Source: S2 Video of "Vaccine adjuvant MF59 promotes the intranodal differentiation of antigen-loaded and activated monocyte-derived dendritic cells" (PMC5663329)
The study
The authors immunize mice with a fluorescent model antigen, the protein phycoerythrin (PE), with or without MF59, an oil-in-water emulsion adjuvant. They examine antigen-presenting cells, antigen uptake and antigen distribution in the lymph node draining the injection site.

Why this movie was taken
To follow antigen and adjuvant in the draining node in real time. A living mouse was injected between the toes of the right leg with PE plus MF59 labelled with the lipophilic dye DiO, and its popliteal lymph node was imaged by intravital two-photon microscopy. Red is PE, green is MF59, blue is the collagen capsule of the node. Single merged view. Snapshots are 30 s apart, for about 1 h; the printed clock is hours:minutes:seconds and runs from 00:00:00 to about 01:02:00. Whether clock zero is exactly the moment of injection is not stated. The axis arrows at lower left mark 120 µm. A companion movie shows PE injected without MF59.

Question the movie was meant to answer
Do PE and MF59 signals change in the node during the recording, and if so when, where, and do the two behave alike or differently?

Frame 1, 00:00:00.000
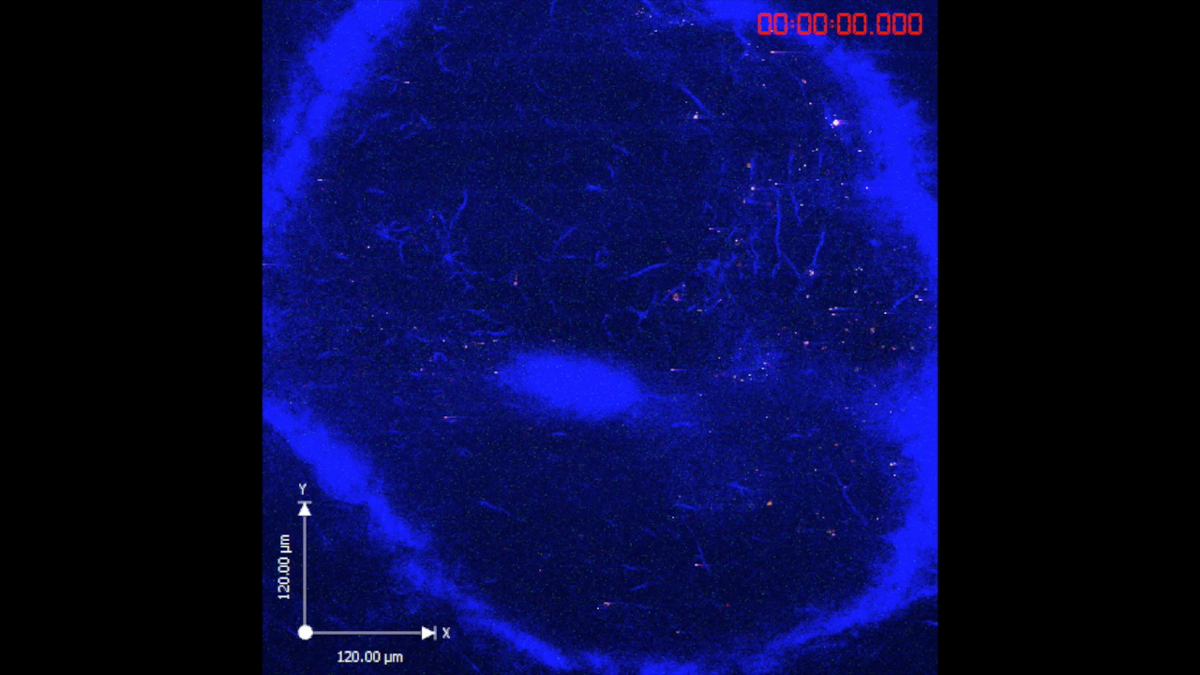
The popliteal node filters lymph draining from the foot, and here it is almost empty of both tracers. Its collagen capsule forms the bright rim, cut by the optical plane into a ring roughly 600 µm across. Thin branching collagen strands inside probably belong to the reticular scaffold, and the dense central patch may be an inward fold of capsule, a trabecula or the sheath of a vessel.

In lymph nodes generally, afferent lymph enters the subcapsular sinus just beneath the capsule. Sinus macrophages there capture particles, while conduits carry mainly small proteins inward. PE, at about 240 kDa, is too large for easy conduit entry, and MF59 droplets, around 160 nm, are larger still. Both could also arrive later inside migrating cells, but drainage in lymph takes minutes and cell migration typically takes hours. The experiment therefore asks whether antigen and adjuvant arrive early, and whether they share a route and a site of retention.

At clock zero, neither PE nor MF59 lines the sinus or fills any cell-sized structure clearly. The scattered pinpoints, denser toward one side of the node, mostly look whitish or orange, so they register in several channels; they are probably autofluorescent material, although a trace of early tracer cannot be excluded.

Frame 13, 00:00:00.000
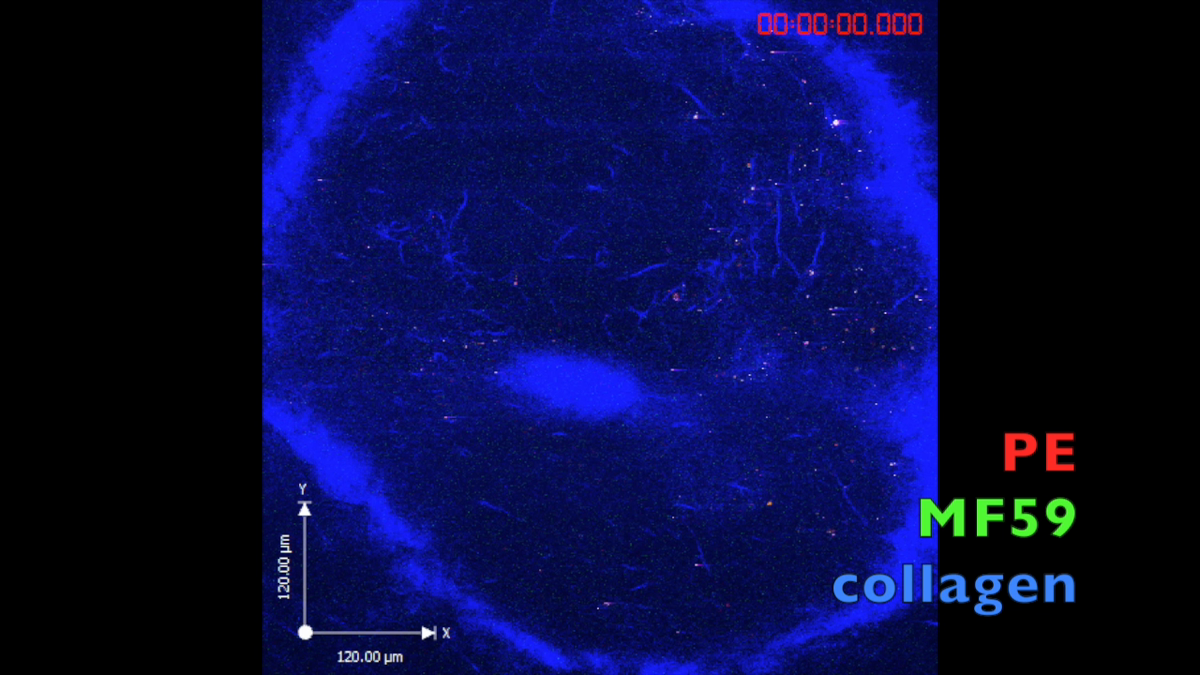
The node has not changed, because no biological time has passed: the clock still reads zero and the same opening snapshot is being held while the channel legend fades in. The capsule, the inner collagen strands and every pinpoint stay exactly where they were, so this stretch says nothing yet about drainage, uptake or cell movement.

It does fix the baseline. Any PE or MF59 that later appears along the subcapsular sinus, between the collagen strands or inside cell-sized bodies can be judged against this nearly empty node. The pinpoints can be tested the same way: autofluorescent material should keep roughly its present brightness and number, whereas tracer delivered by lymph should add signal that is clearly in the PE or the MF59 channel.

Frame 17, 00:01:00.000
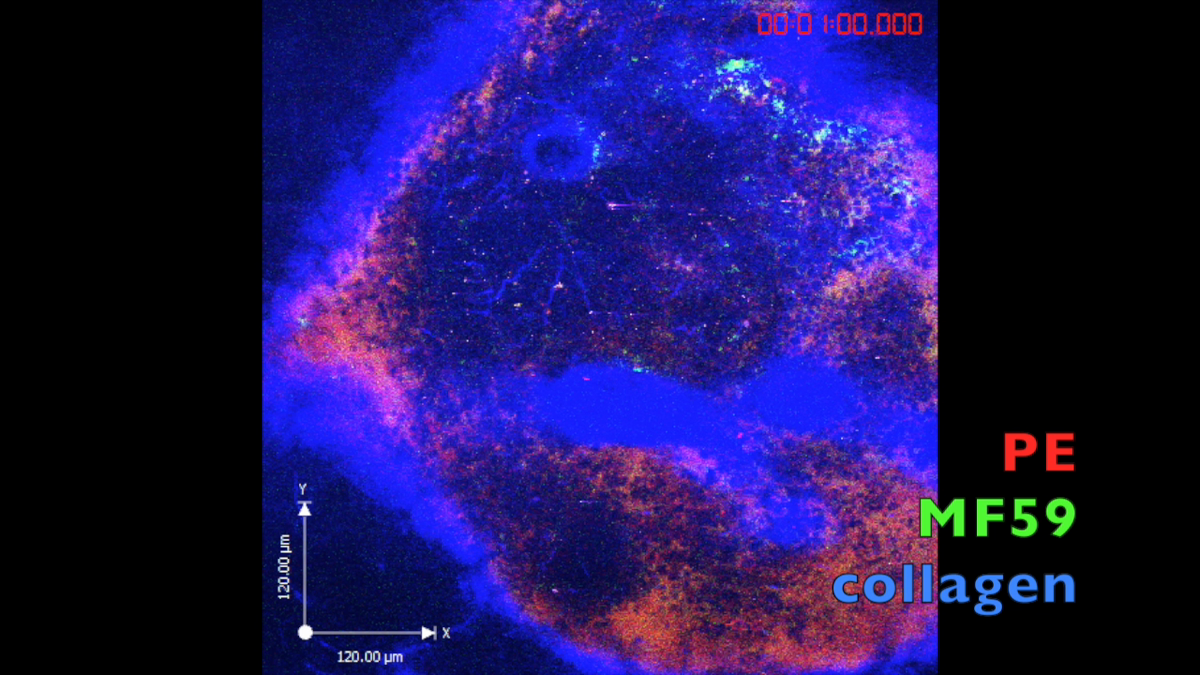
The node now holds both tracers, and in a pattern that fits delivery by lymph. PE spreads as a diffuse mesh along the inner face of the capsule, as in a filled subcapsular sinus, and reaches broad areas on the far side of the central collagen. Those areas may be medullary or interfollicular sinuses, or cortical sinus cut at a slant. Rounded regions stay nearly free of PE, probably packed lymphocytes that large proteins enter poorly.

MF59 behaves differently: its brightest signal is in compact clumps near one stretch of capsule, perhaps droplets pooled near an inlet or caught by sinus macrophages. PE areas also carry some MF59-channel signal, either dispersed adjuvant or spectral overlap.

The arrival cannot be timed. The capsule outline has moved, a new ring that may be a vessel sheath has appeared, and the fine strands no longer match those at zero, so this is a different section of the node. The empty first snapshot may even be a reference taken before tracer could arrive. If the clock is continuous, one minute is far too short for cells to have walked from the foot; if not, only the sinus-like pattern argues for lymph.

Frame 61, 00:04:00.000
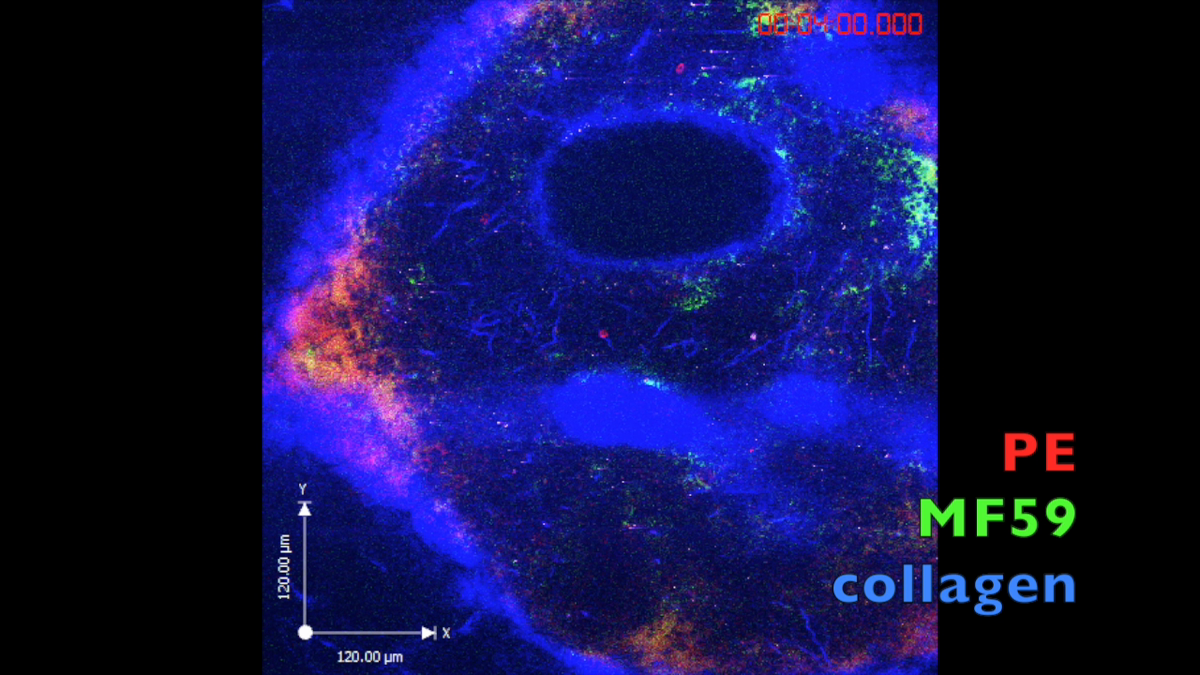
The node is losing diffuse PE from this optical section while MF59 stays in discrete clusters, so the two tracers now separate more clearly. PE fades between 1 and 2 minutes beyond the central collagen and near the MF59-rich side, yet remains strong at the pointed corner of the capsule. Soluble protein may be flushing onward with lymph, whereas droplets held by sinus macrophages would stay put. A lacy MF59 cluster and a smaller one beside the cavity persist from 2 to 4 minutes, as do two cell-sized PE-channel bodies that could be cells with antigen or autofluorescent cells.

The collagen ring has opened into a signal-free cavity over 200 µm wide, largest at 3 minutes, then smaller. Such reversals point to the section changing depth, so part of the PE loss may be too. My vessel-sheath reading now looks unlikely: a dent in the capsule fits better, with MF59 along its node side where a subcapsular sinus should lie.

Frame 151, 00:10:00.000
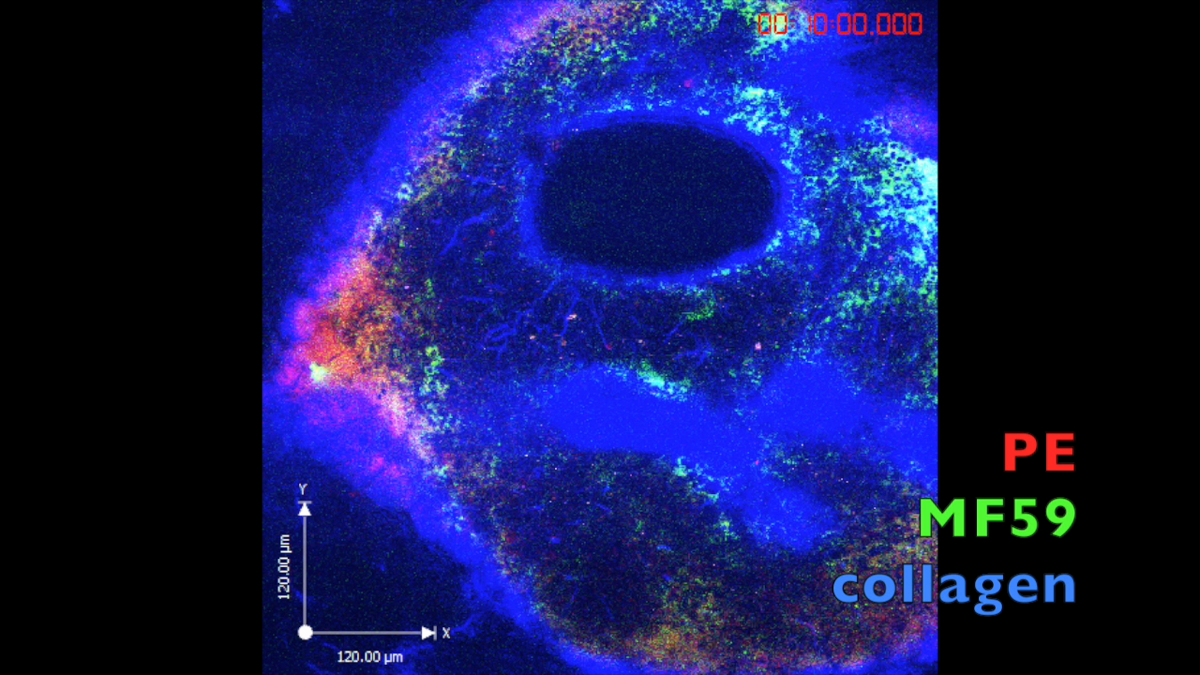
The node is accumulating MF59 at several fixed sites and, more modestly, PE along its capsule. The section wavers: the cavity narrows from about 210 to 165 µm between 4 and 8 minutes and the inner collagen swells at 7 and shrinks again at 8. The 4- and 8-minute sections show similar amounts of collagen, however, and MF59 covers about 1.6 times more area at 8, at the pointed corner, along the capsule and beside the central collagen. Growth in fixed places favours continued lymph delivery with local trapping, probably by sinus macrophages. PE changes little at the corner but strengthens along the adjoining capsule, so it is probably still entering the subcapsular sinus.

Between 8 and 10 minutes MF59 seems to surge, forming a net around dark, cell-sized gaps, probably lymphocytes with droplets between them or on macrophage processes. But the cavity widens again to about 215 µm, the collagen masses broaden and fine strands vanish, so a depth shift probably makes most of this jump.

The two cell-sized PE-channel bodies keep their places through 9 minutes, which suggests sessile cells, though autofluorescence remains possible. A spot on the cavity wall flares at 9 minutes with streaks along the scan line, so it overloads the detector and is probably debris or pigment.

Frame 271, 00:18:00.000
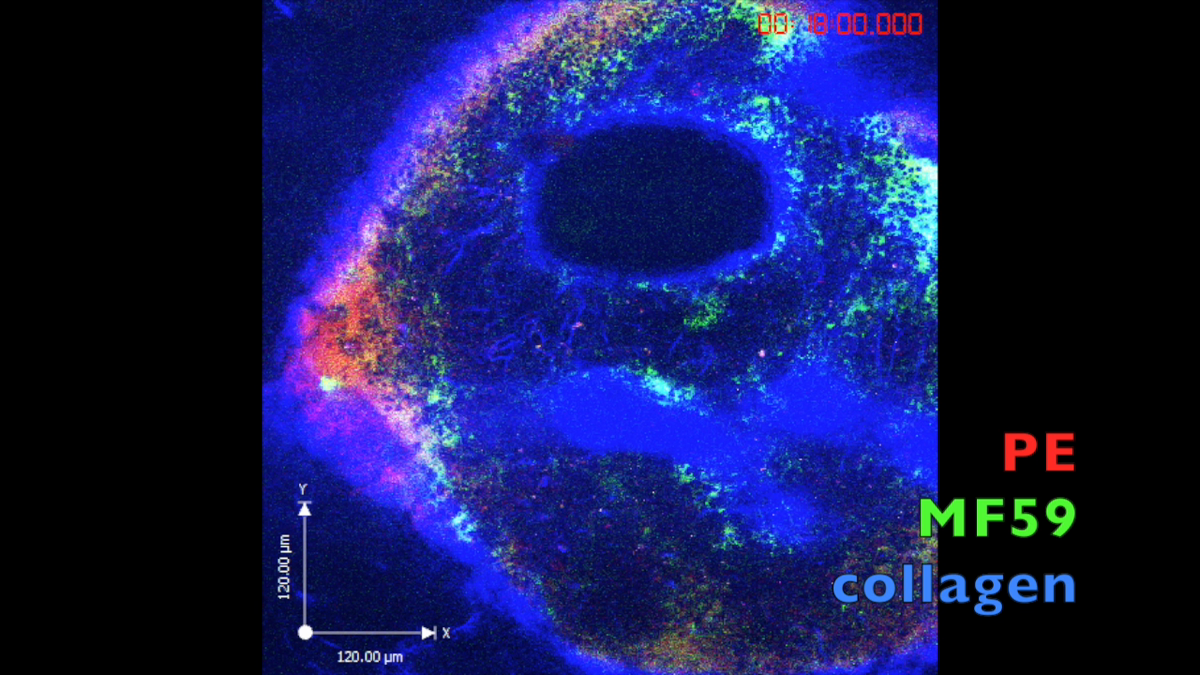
The node is still gaining both tracers, but two abrupt shifts of the section, at 12 and 17 minutes, dominate what the movie shows. At each, within one minute, the collagen masses shrink, fine strands return to the cortex and the large MF59 network beyond the cavity thins; between them, from 12 to 16 minutes, all of these reverse together. Slow focal drift followed by refocusing fits this best. It also suggests that the 8-10 minute surge was largely drift.

The sections just after the two shifts resemble each other most, so they compare best. At 18 minutes the large MF59 network gives about a quarter more signal than at 12, and MF59 is also denser along the capsule, while the collagen has broadened much less than this. Continued lymph delivery with trapping in or near the subcapsular sinus would explain it. PE at the corner is nearly unchanged, but PE along the capsule away from the corner is stronger too. It stays within the subcapsular band, without clear spread into the interior.

The overloading spot on the cavity wall returns at 15-16 minutes, when the collagen is broadest, and is gone by 18. A fixed object moving in and out of the section explains this better than antigen uptake.

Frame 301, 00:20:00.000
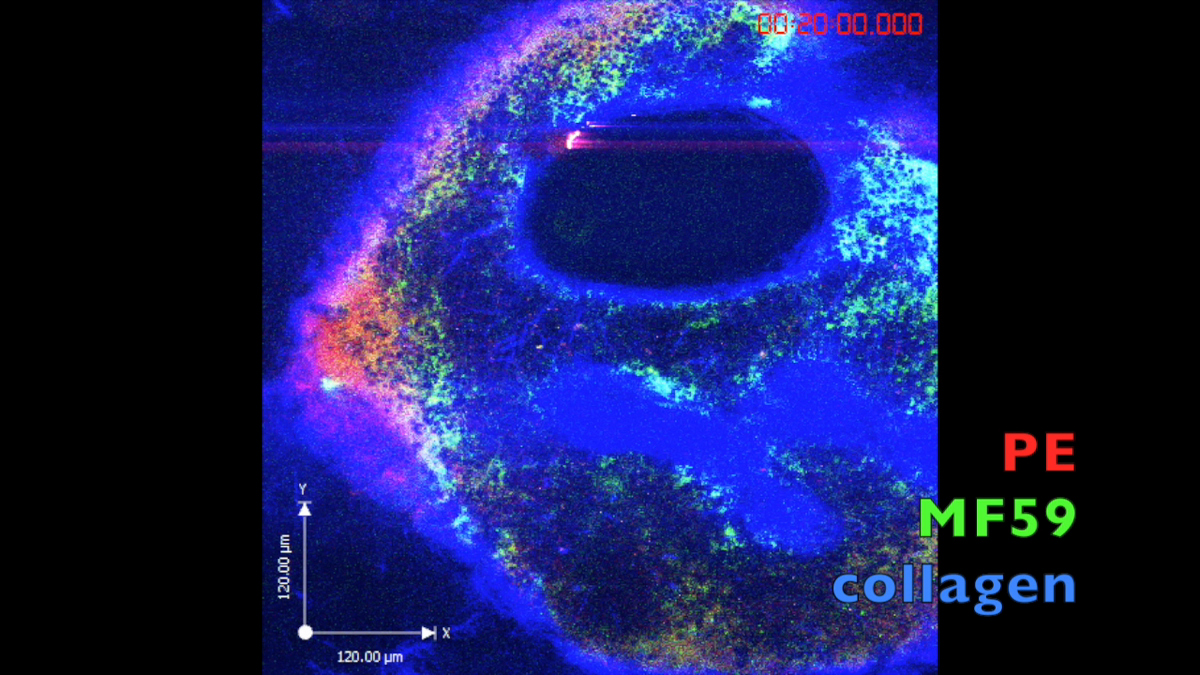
The node still holds its MF59 near the surface, and most of the apparent gain in these two minutes is probably the section rising toward that store. The cavity widens from about 210 to 265 µm between 18 and 20 minutes, the collagen masses broaden, and the MF59 network beyond the cavity thickens in step, while the small cluster on its near side shrinks. If the cavity is a dent in the capsule, a shallower cut would widen it and graze more of the sinus and outer cortex. MF59 still outlines dark, cell-sized gaps, so most lymphocytes there probably remain unlabelled.

PE stays at the pointed corner and along the capsule, without clear inward spread.

The bright spot on the cavity wall returns at 19-20 minutes at the same site, as a fixed object re-entering the section would. Its whitish core and streaks along the scan line indicate detector overload, so it is probably debris or pigment, not PE uptake.

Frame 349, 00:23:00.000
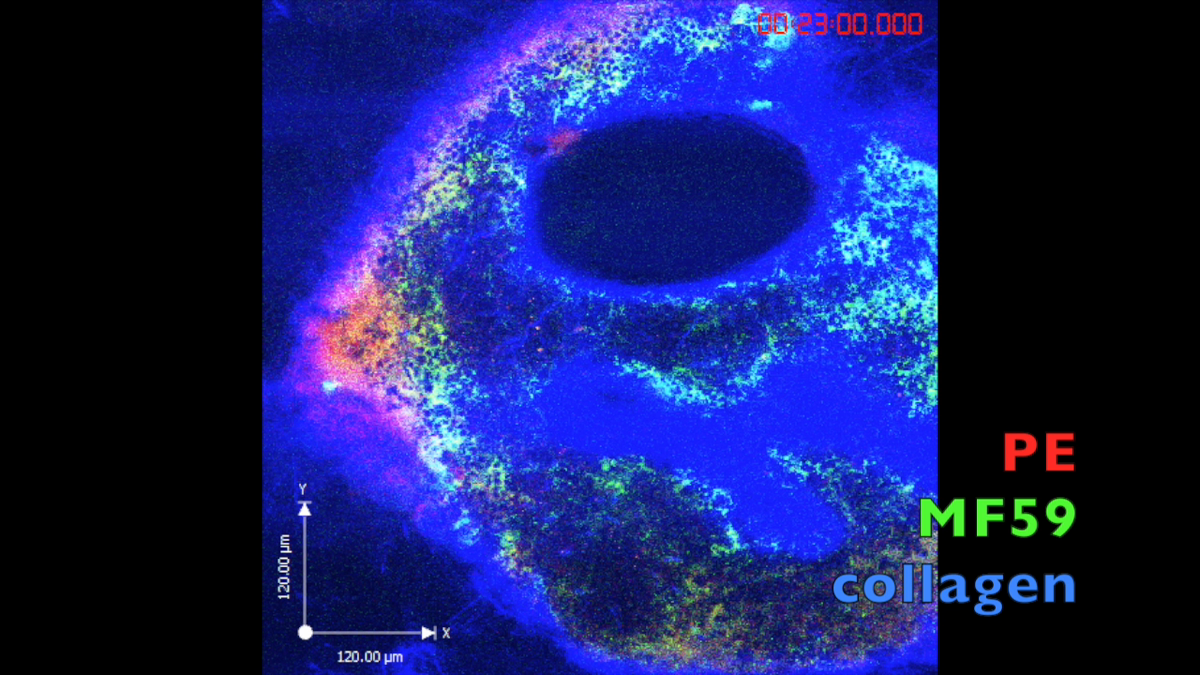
The node shows more MF59 along the borders of its inner collagen, but drift of the section can account for nearly all of it. Between 20 and 23 minutes, separate clusters beside the central collagen join into an almost continuous arc, and MF59 thickens between the pointed corner and the deeper cortex. The collagen masses broaden and merge over the same minutes, by about a third in area, and the MF59 gain is close to what earlier swings of that size produced. The cavity, by contrast, narrows slightly, from about 265 to 250 µm, so it does not follow depth in any simple way. If the collagen borders sinuses, the arc may mark droplets held by sinus-lining macrophages that the section is now reaching. Dark cell-sized gaps persist within the MF59 net.

PE does not follow this pattern: it stays at the corner and along the capsule, with no inward spread.

The overloaded spot on the cavity wall is gone by 21 minutes, but a PE-channel patch beside it appears and brightens through 23, together with the collagen. That patch may be a small pocket of PE or autofluorescent tissue.

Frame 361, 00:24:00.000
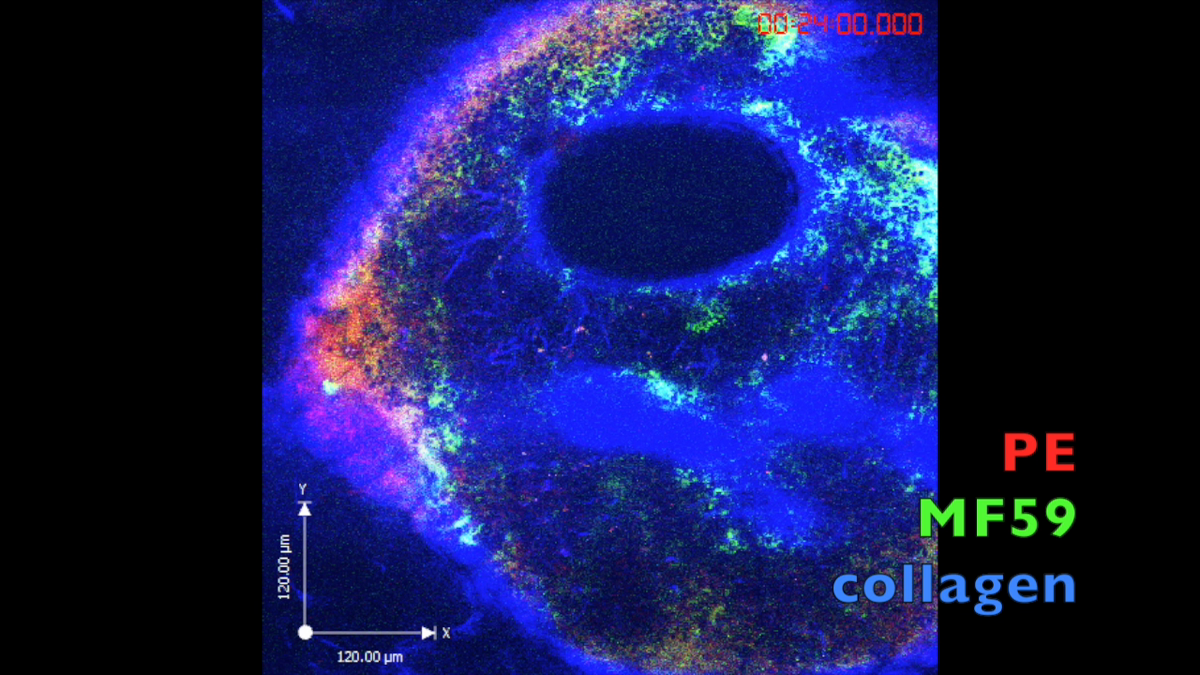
The node has probably not cleared MF59 in this minute; the section has jumped again, as at 12 and 17 minutes, to tissue that holds less of it. The cavity narrows, the collagen masses shrink and separate, and fine strands reappear in the dark cortex, all together. Over the same minute the MF59 arc beside the central collagen breaks into short pieces, and the net behind the pointed corner thins. Real clearance should not change the collagen with it.

The strands now closely match those at 18 minutes, which makes a fairer test. Against that section the far-side MF59 network is about a third stronger and the capsular MF59 slightly denser, so a true gain by lymph delivery and trapping is likely beneath the drift. MF59 still outlines unlabelled cell-sized gaps, and seems strongest near capsule and collagen, as expected if sinus-lining macrophages hold it.

PE stays at the corner and shows more broadly along the adjoining capsule than a minute ago, with a faint patch at the far edge beyond the cavity. Against 18 minutes it is only slightly stronger, so this mainly reflects the change of section. The lymphocyte-rich interior gains no clear PE. The PE-channel patch on the cavity wall nearly disappears.

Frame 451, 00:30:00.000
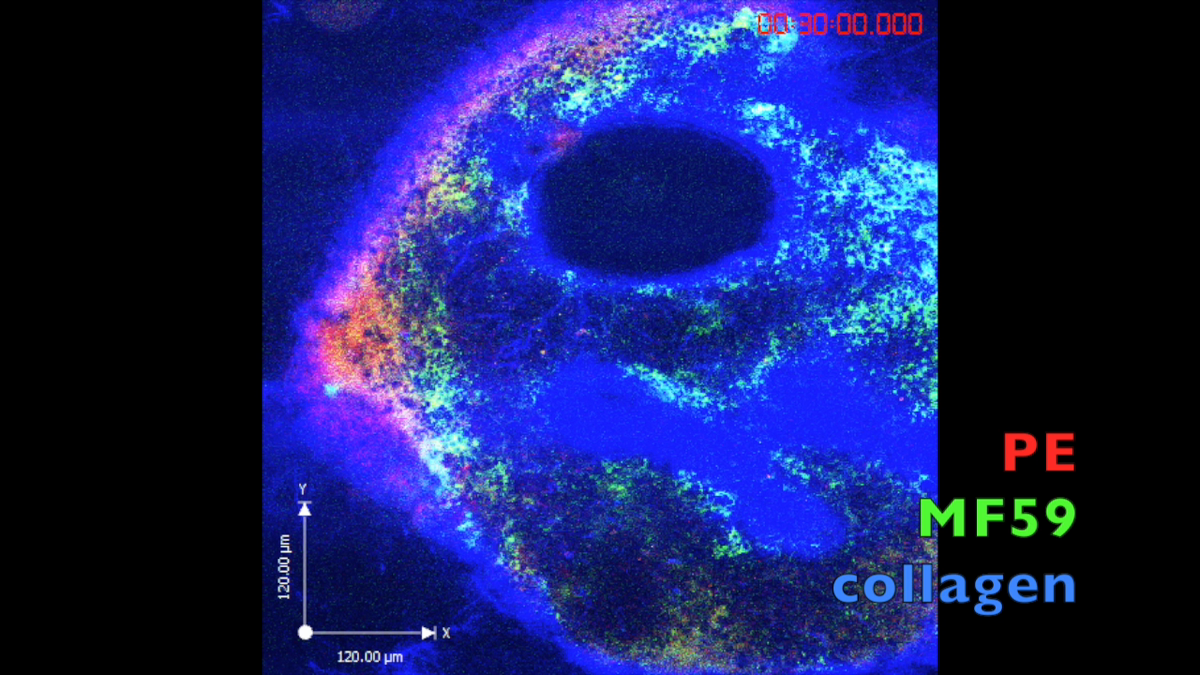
The node is holding its MF59 and may still be adding some, but the slow six-minute gain again follows the collagen too closely to count as delivery alone. MF59 beside the central collagen rejoins into an arc, and the net behind the pointed corner and beyond the cavity becomes denser, while the collagen masses broaden and fine strands fade. This resembles 20-23 minutes, before the abrupt reversal at 24, so slow focal drift followed by refocusing probably explains both rises. The small cluster below the cavity dims meanwhile, as a shifting section would produce.

The cavity narrows from about 235 to 210 µm as its collagen wall thickens, so my rule that a shallower cut widens it is now doubtful, as is the simple dent reading.

MF59 still surrounds unlabelled, cell-sized gaps, consistent with droplets held between lymphocytes or on macrophage processes. PE stays at the corner and capsule without matching this inward pattern; its faint far-edge patch fades, while the cavity-wall patch returns, probably with the section.

